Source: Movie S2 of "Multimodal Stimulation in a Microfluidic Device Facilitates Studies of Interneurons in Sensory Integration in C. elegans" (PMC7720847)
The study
The authors built a microfluidic chip that holds a single adult worm without drugs, delivers chemicals by flow and presses the body with air-driven PDMS membranes, while neuron activity is recorded by calcium imaging.

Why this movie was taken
It is an example of one animal given two kinds of stimulus: 5 s of 0.1% SDS (to the tail, per the text), then a 1 s weak mechanical stimulus to the posterior region. The worm is probably the wild-type background strain with glr-1 promoter-driven GCaMP6 (green, brighter when calcium rises); the caption does not state the genotype. Left: fluorescence image, 40x air objective, 100 ms exposure; the white outline marks the PVC interneuron. Right: ΔF/F0 of PVC against time, 0 to 180 s; the red circle is the current time point. Dashed vertical lines mark stimuli: the red pair (about 30 to 35 s) is presumably SDS, the blue pair (about 65 to 67 s) presumably mechanical. Playback 5x. No scale bar.

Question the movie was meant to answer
Does calcium in PVC change over the recording, and if so when, relative to each stimulus, and by how much?

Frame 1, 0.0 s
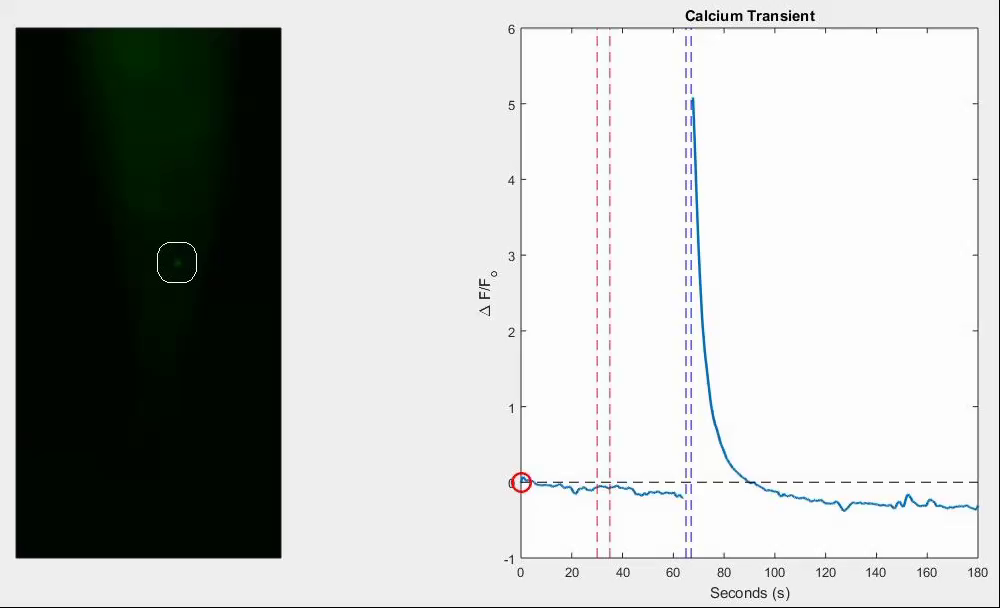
PVC is one of a pair of command interneurons whose cell bodies sit in the lumbar ganglia of the tail. Other work shows that PVC collects posterior sensory input and helps drive forward movement, so a worm touched from behind accelerates away. Touch reaches it largely from the PLM receptor neurons, which sense gentle posterior touch and are linked to PVC by gap junctions. Chemical input comes from phasmid neurons such as PHB, which detect SDS at the tail and synapse onto PVC and the backward-command neuron AVA. The experiment therefore asks how one neuron handles two senses: SDS first, then a brief press. GCaMP6, probably expressed from the glr-1 promoter, brightens when calcium enters the depolarised cell.

Now PVC is at rest. Its soma is a barely visible point in the tapering tail, with ΔF/F0 near zero, as expected for low calcium before any stimulus. The broad haze filling the body toward the head is probably intestinal autofluorescence rather than neural activity. The full trace is already drawn, including a break around the press that will hide the onset of any response there, but only the marker at time zero describes the cell's present state.

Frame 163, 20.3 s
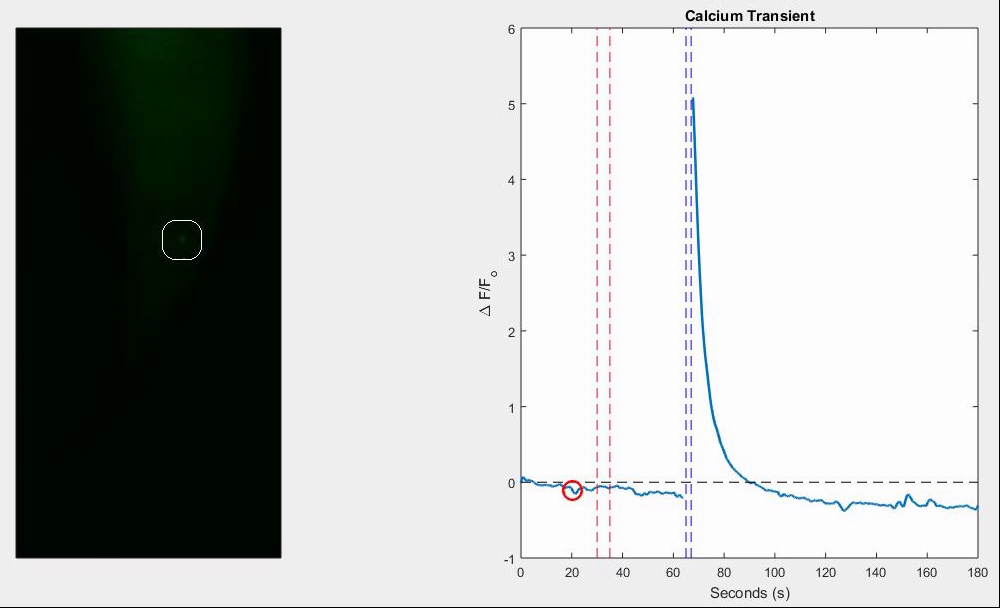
PVC stays quiet through this unstimulated period, so its resting calcium provides the baseline for judging the SDS response. ΔF/F0 slides from slightly above zero to roughly −0.1 over 20 s, with no rise that would suggest spontaneous depolarisation. Such a slow, shallow decline is probably GCaMP bleaching or a slight change in focus, although a small fall in resting calcium cannot be excluded.

The worm itself is not still: because it is held without drugs, its body-wall muscles can still contract. The tail slips backward and is drawn headward again by about 9 s, slips back once more by 14 s, then from about 19.9 s is pulled abruptly toward the head and sideways. PVC is carried almost a full width of its outline in half a second. The soma looks fainter at that moment and the trace dips, so the dip is more likely motion blur or the cell leaving focus than inhibition of PVC. Fluctuations of about 0.1 are therefore within what movement alone could produce here, and a believable SDS response should exceed them.

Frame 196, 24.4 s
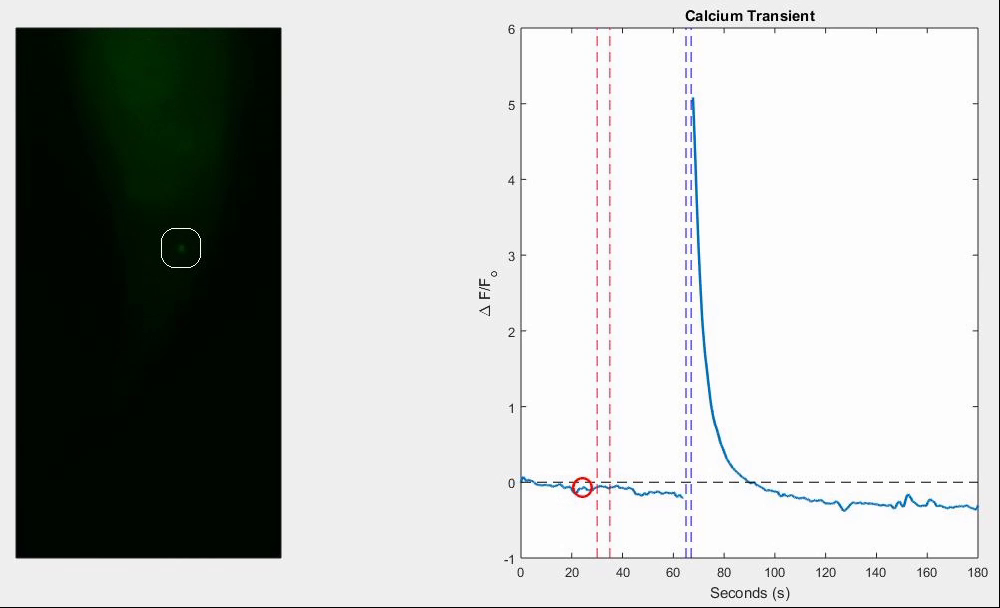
PVC remains at rest while the tail completes a strong contraction and relaxation, probably of the posterior body-wall muscles. The tail draws PVC headward by over half the width of its outline more, reaching its limit at 21.0 s, then slides back, mostly by 22.9 s.

The intestine behind this movement brightens steadily, by about a third over its level before the pull, and is still bright at 24.4 s although the tail is relaxing. PVC's soma recovers only to its earlier brightness, so refocusing alone does not explain the intestinal rise. In other work, posterior contractions of the defecation cycle are paced by calcium waves in the intestine [PMC2409367]. If the reporter leaks into the gut, this could be such a wave; a roll that brings more intestine into focus could look the same, and one event cannot tell them apart.

ΔF/F0 bottoms near −0.15 at about 21 to 21.8 s and recovers to roughly −0.08 as the tail settles and the soma sharpens, so for PVC itself focus is the likelier cause. PVC shows no clear activation accompanying the movement.

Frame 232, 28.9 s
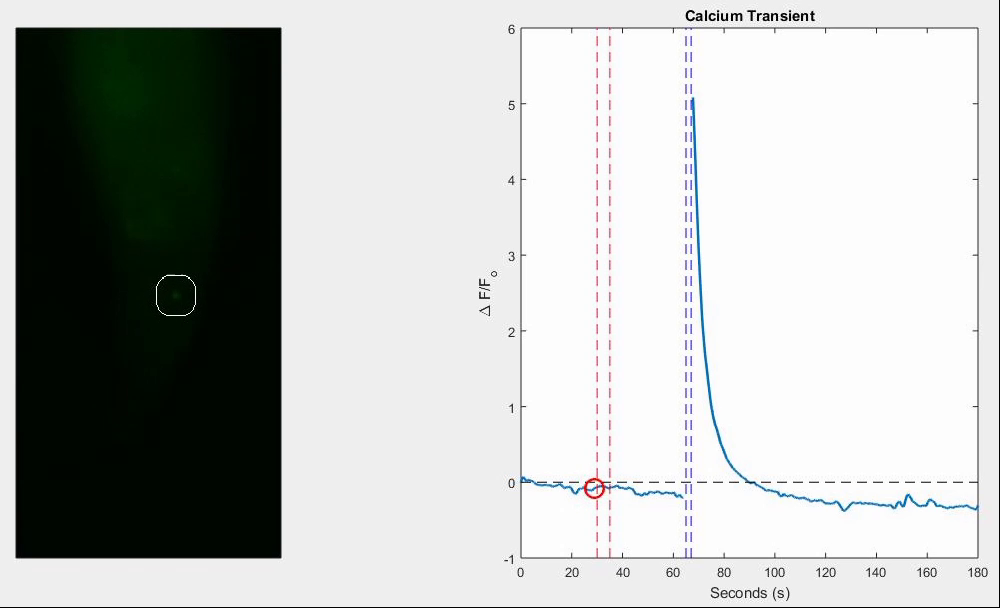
PVC stays at rest through the last seconds before SDS, even as the tail carries it backward. The soma slides away from the head by nearly its outline's width until 26.7 s, pauses for roughly 1.5 s, then moves again by 28.9 s. In that second step the intestinal region swings sideways while PVC hardly does, so the posterior body is bending or rolling as well as lengthening. Relaxing body-wall muscles could do this; the whole worm slipping back in the channel could add to it, since the head is out of view. The intestine meanwhile loses most of its recent brightening, so that was a transient of several seconds rather than a lasting change.

ΔF/F0 sags to about −0.13 at 28.2 s and returns to roughly −0.08, within the range already attributed to movement. Any touch-receptor input caused by sliding against the walls therefore produces no detectable calcium rise in PVC. Its level just before SDS is slightly below zero, so the chemical response is better judged against this local baseline than against the zero line.

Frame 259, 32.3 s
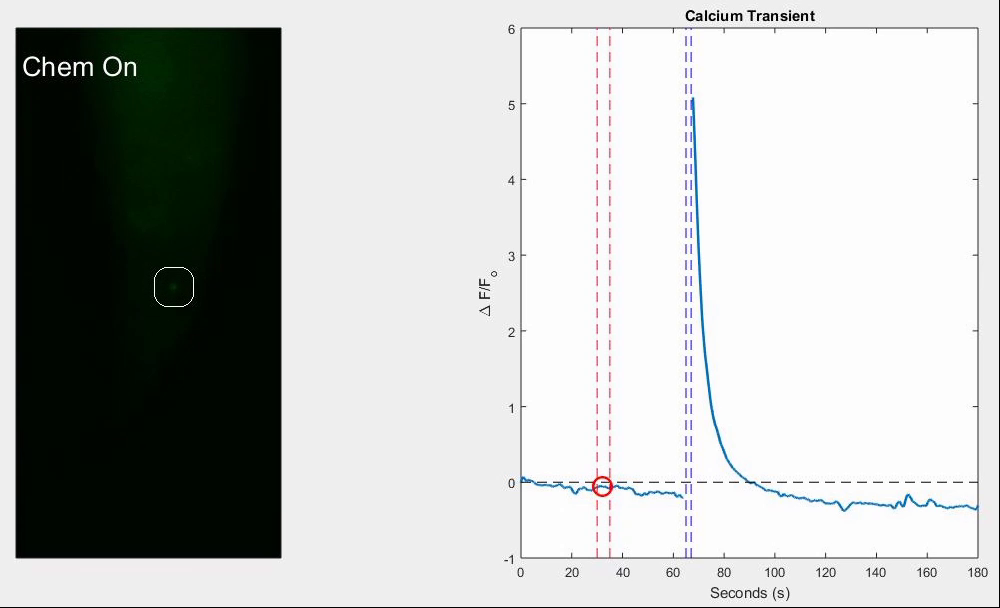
PVC shows no clear calcium response in the first two seconds or so of SDS. The chemical comes on by 30.1 s, yet ΔF/F0 only edges from about −0.08 to −0.05 and the soma stays a faint point. That rise is smaller than the changes movement produced before the stimulus, and it begins around the onset, so it cannot be credited to synaptic input. SDS may not yet have fully reached the phasmid endings, or PHB may be active while its drive to PVC is too weak for GCaMP to report; PHB itself is not seen here.

The posterior body does move. From about 31 s the intestinal region swings sideways while PVC stays almost in place, then PVC is drawn slightly toward the head by 31.9 s. The swing undoes the sideways bend that began before SDS, so a spontaneous adjustment, probably from uneven body-wall muscle contraction, is a simple explanation. Because it follows SDS onset by about a second, an early avoidance movement or a push from switched flow remains possible.

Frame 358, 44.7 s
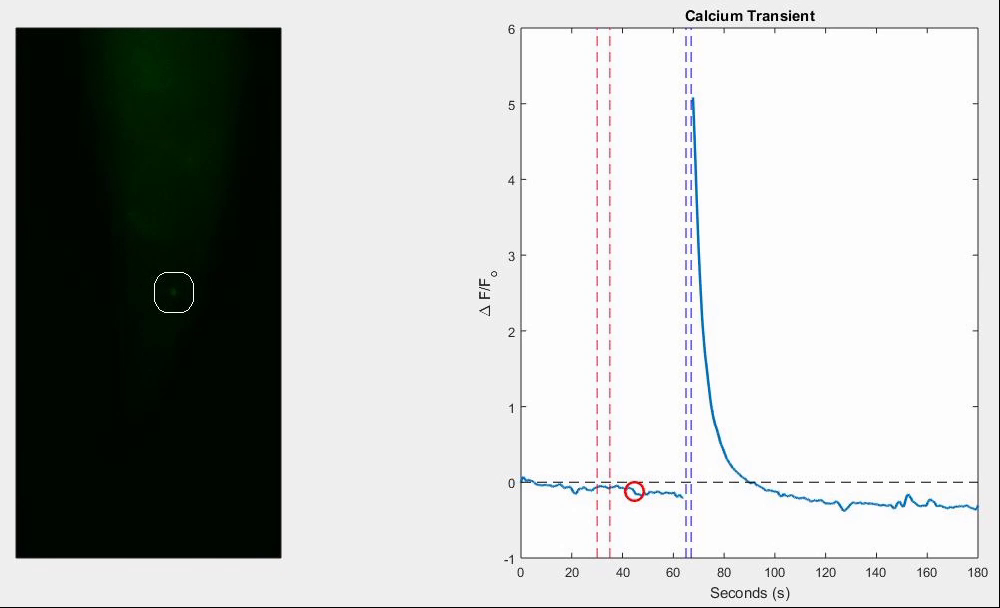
PVC passes through the rest of the SDS pulse and nearly 10 s of washout without a detectable calcium response. ΔF/F0 stays between about −0.05 and −0.08 until 44 s, and the soma remains a faint point. A modest delay in SDS arrival therefore cannot explain the silence. The stimulus may have recruited PHB poorly, or its synaptic drive onto PVC stayed below what GCaMP can report. The pulse may also be too short: in the paper's other recording, 30 s of 0.1% SDS raised PVC strongly, but only from about 8 s after onset. A subthreshold input could still alter how PVC responds to the coming press, but one animal cannot show that.

The body-wall muscles keep making small adjustments: the tail carries PVC slightly headward by 36 s, back by 39 s, headward again by 41 s and back by 44 s. ΔF/F0 slips to about −0.13 at 44.7 s, after that last slide has ended and with the soma no dimmer, so its cause is not visible here. Weak inhibition cannot be excluded, and smoothing of the trace is another possibility.

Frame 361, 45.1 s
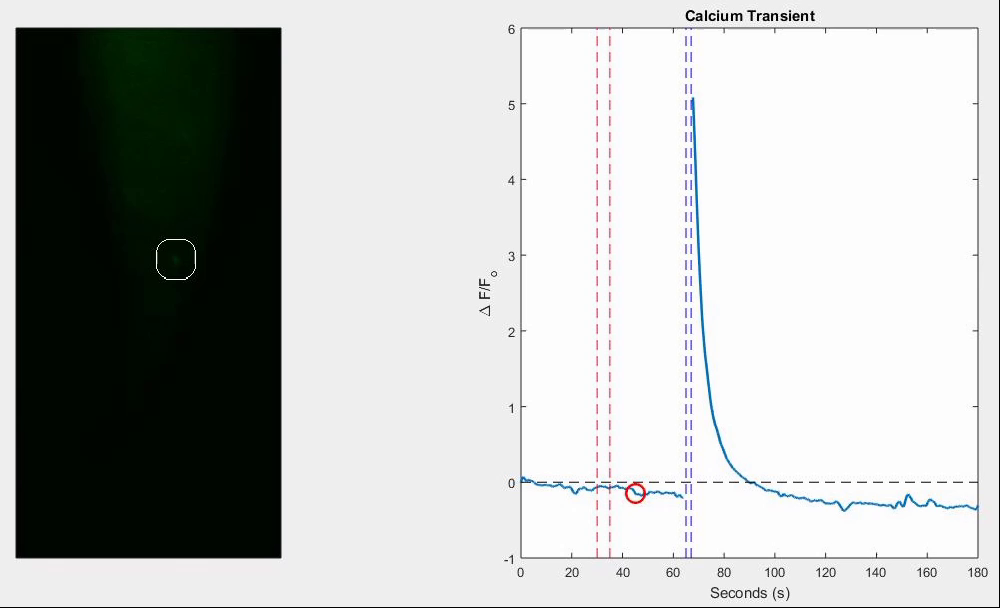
The posterior body-wall muscles probably contract abruptly here, pulling PVC toward the head by most of the width of its outline in about 0.4 s. The intestinal region also shifts sideways, while PVC itself barely moves sideways, so the pull seems to include some bending or rolling of the body. The worm slipping forward as a whole could contribute, since its head is out of view.

PVC shows no activation with this jerk: its soma becomes slightly fainter and less sharp, and ΔF/F0 goes from about −0.13 to −0.15. Because sharpness falls along with brightness while the intestine near it does not dim, motion blur or loss of focus is a likelier cause than inhibition. The pull comes about 10 s after SDS ended, so a direct chemical reflex is unlikely. It is quicker but smaller than the one near 20 s, and a gap of roughly 25 s is short for the defecation rhythm, typically about 45 to 50 s in feeding worms [PMC2409367], making spontaneous movement a better explanation for at least one of them.

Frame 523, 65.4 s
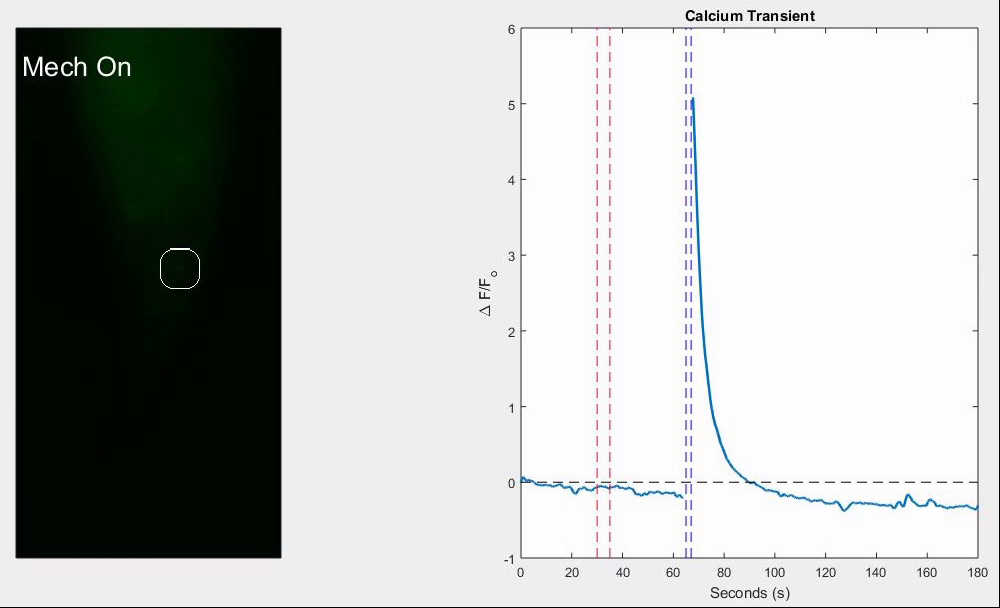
PVC stays quiet until the press, and 0.4 s or less into it there is still no visible calcium rise. ΔF/F0 lies between about −0.12 and −0.21 up to 64 s, so no delayed SDS response appears in nearly 30 s after the pulse. The tail first makes a second headward pull with a sideways bend at 48 to 49 s, settles back by 51 s, then from 60.9 to 62.4 s draws PVC headward by most of its outline's width and holds it there until the press. During that hold the intestine brightens by over a quarter while PVC does not. The same pairing followed the pull near 20 s, about 41 s earlier, which would suit a defecation-like cycle, though two events and an unknown source for the gut signal make this a guess.

With the membrane now pressing, PVC shifts backward by about a quarter of its outline's width and its soma almost vanishes. The press has probably deformed or tilted the body and pushed PVC out of focus, so its darkness is not evidence of inhibition. PLM, and perhaps harsh-touch neurons such as PVD, may already be depolarising PVC, but calcium entry and GCaMP brightening lag behind. The trace is blank from about 64 s.

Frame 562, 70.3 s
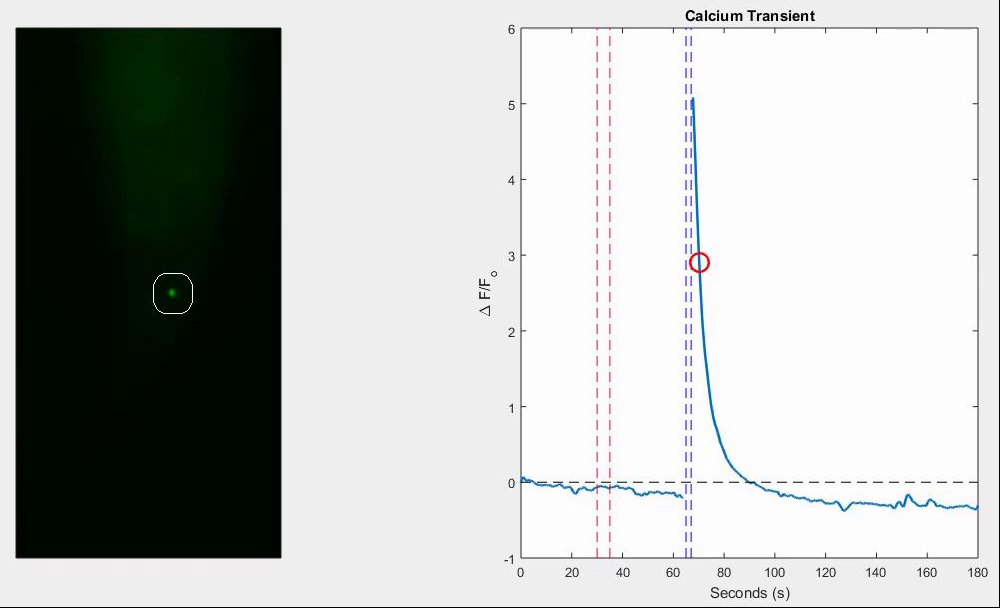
PVC is strongly activated by the press, and its calcium is already falling. The soma is about as bright as before the press at 65.8 s, clearly brighter but blurred at 66.1 s, and a bright, sharp point by 66.5 s, so calcium rose within about a second of touch, mostly while the press was still marked on. Soma brightness tops out at 67.3 to 67.6 s, only about 5% above its value when the trace resumes, so the blank hides the rise but little of the peak. Refocusing helps sharpen the cell, but a ΔF/F0 near 5, against movement changes of about 0.1, requires real calcium entry. Excitation from PLM, perhaps joined by harsh-touch neurons or by phasmid neurons, which also sense touch in other work [PMC5307315], probably opens voltage-gated calcium channels in PVC; those inputs are not seen here.

ΔF/F0 drops from 4.9 at 68.0 s to 2.9 at 70.3 s, suggesting that drive fades soon after the press and pumps clear calcium, with GCaMP unbinding also shaping the decay. Meanwhile the tail carries PVC back to where it lay before the headward pull at 62 s. This looks more like recoil or relaxation than the forward escape PVC promotes, though confinement may prevent that. Whether SDS altered this response remains unknown.

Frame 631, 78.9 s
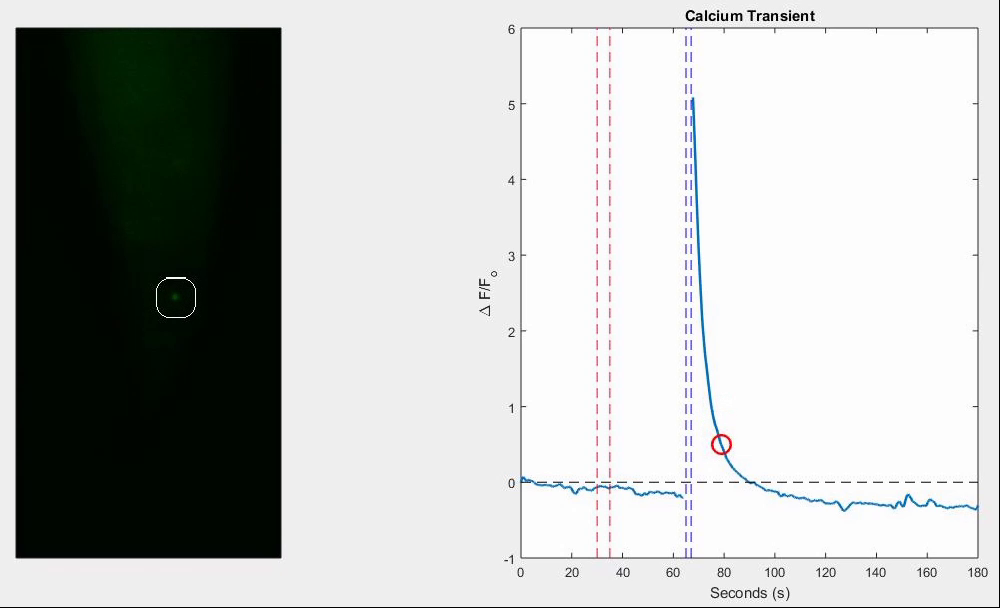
PVC is clearing the calcium that the press let in, returning toward rest with no second burst of activation. ΔF/F0 falls from 2.9 to about 1.1 by 74.7 s, then more slowly to 0.5 at 78.9 s, while the soma fades from a bright point to a faint one. Measured from the pre-press level of roughly −0.17, the signal halves in just under 4 s at first and in about 5 s later. Pumps and exchangers in the plasma membrane and ER probably remove the calcium, while GCaMP6 release slows the readout. Weak lingering depolarisation could lengthen the tail, which the trace alone cannot separate from slow clearance.

The posterior body only wobbles, ending slightly farther back and with the intestinal region shifted sideways. The decay stays smooth through these movements, so it is mainly falling calcium rather than lost focus. PVC's signal thus outlasts a brief touch by over 10 s, but a calcium signal can persist after the depolarisation itself has ended.

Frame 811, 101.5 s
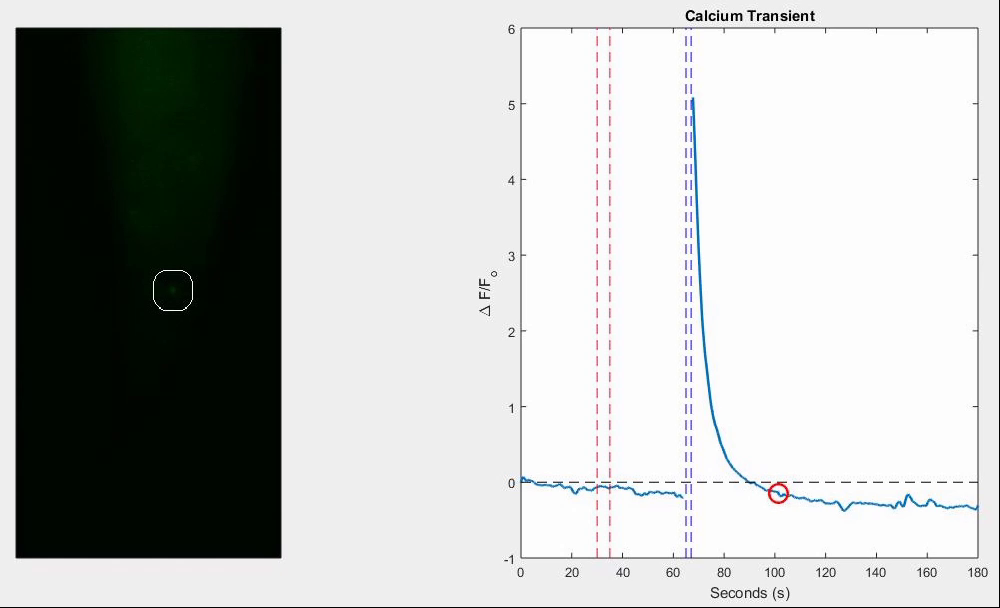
PVC returns to about its pre-press calcium level, roughly 35 s after a brief touch. ΔF/F0 falls from 0.5 to 0.2 by 82.7 s, crosses zero near 90 s and reaches about −0.14 at 101.5 s, while the soma fades to a faint point. The pre-press level of about −0.15 to −0.21 is a better endpoint than zero, because zero was set before the slow downward drift. If that drift has continued, the resting level is now lower still and a small residue may remain to be cleared.

Clearance is slower than at the start of the decay: measured from the pre-press level, the remaining signal now takes about 6 s or more to halve. Transporters probably work more slowly as calcium nears rest, and buffering by GCaMP itself may prolong the tail. Bleaching could contribute to the last small fall.

The tail draws PVC slightly headward, back, then headward again, and the intestinal region swings sideways, with no matching calcium rise. These movements therefore do not detectably re-excite PVC, unlike the press.

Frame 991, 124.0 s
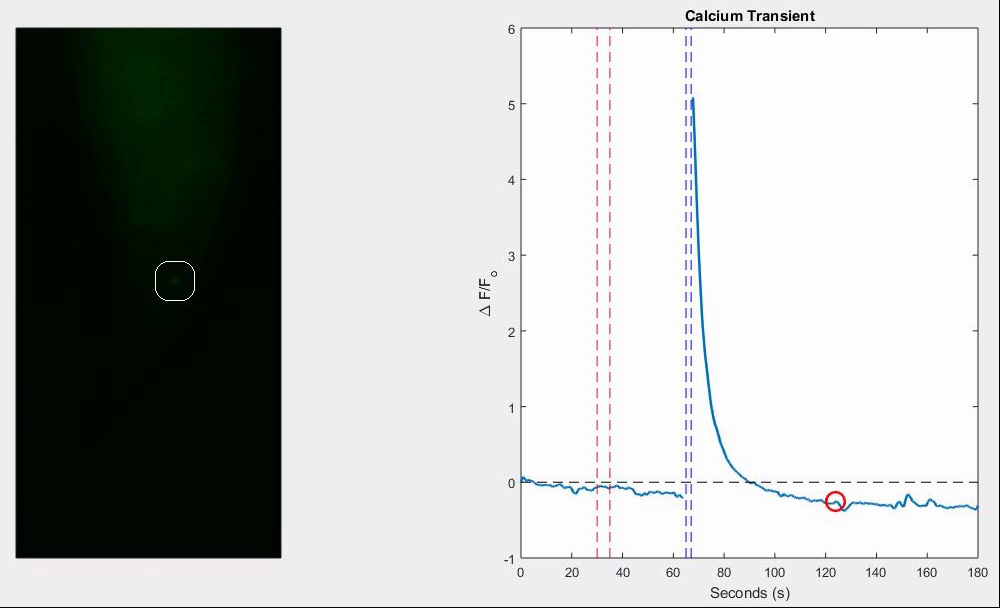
PVC is quiet again, and its signal settles slightly below the pre-press level with no sign of renewed activation. ΔF/F0 slips from about −0.14 to −0.24 by 114 s and then levels near −0.24 until 119 s, so any remaining calcium from the press has probably cleared by then. The low level need not be an after-inhibition: carrying the pre-press drift forward in a straight line would predict about −0.37. Bleaching or gradual focus loss is the simpler cause, though a small calcium undershoot cannot be excluded.

The tail jerks headward briefly at 102.6 s, then makes a much larger pull from about 119 s, drawing PVC headward by most of its outline's width by 122.1 s and releasing about half of it by 124.0 s. ΔF/F0 dips to about −0.29 and returns to −0.25, with the soma hardly changing. The intestine brightens by about a quarter from 120 to 123 s, as it did after the pulls near 20 and 62 s. This pull comes about 55 s after the press; in other work touch can reset a defecation cycle of 50 to 60 s [PMC4657007], so a rhythmic posterior contraction is possible, though not shown. None of these movements evokes a detectable calcium rise in PVC.

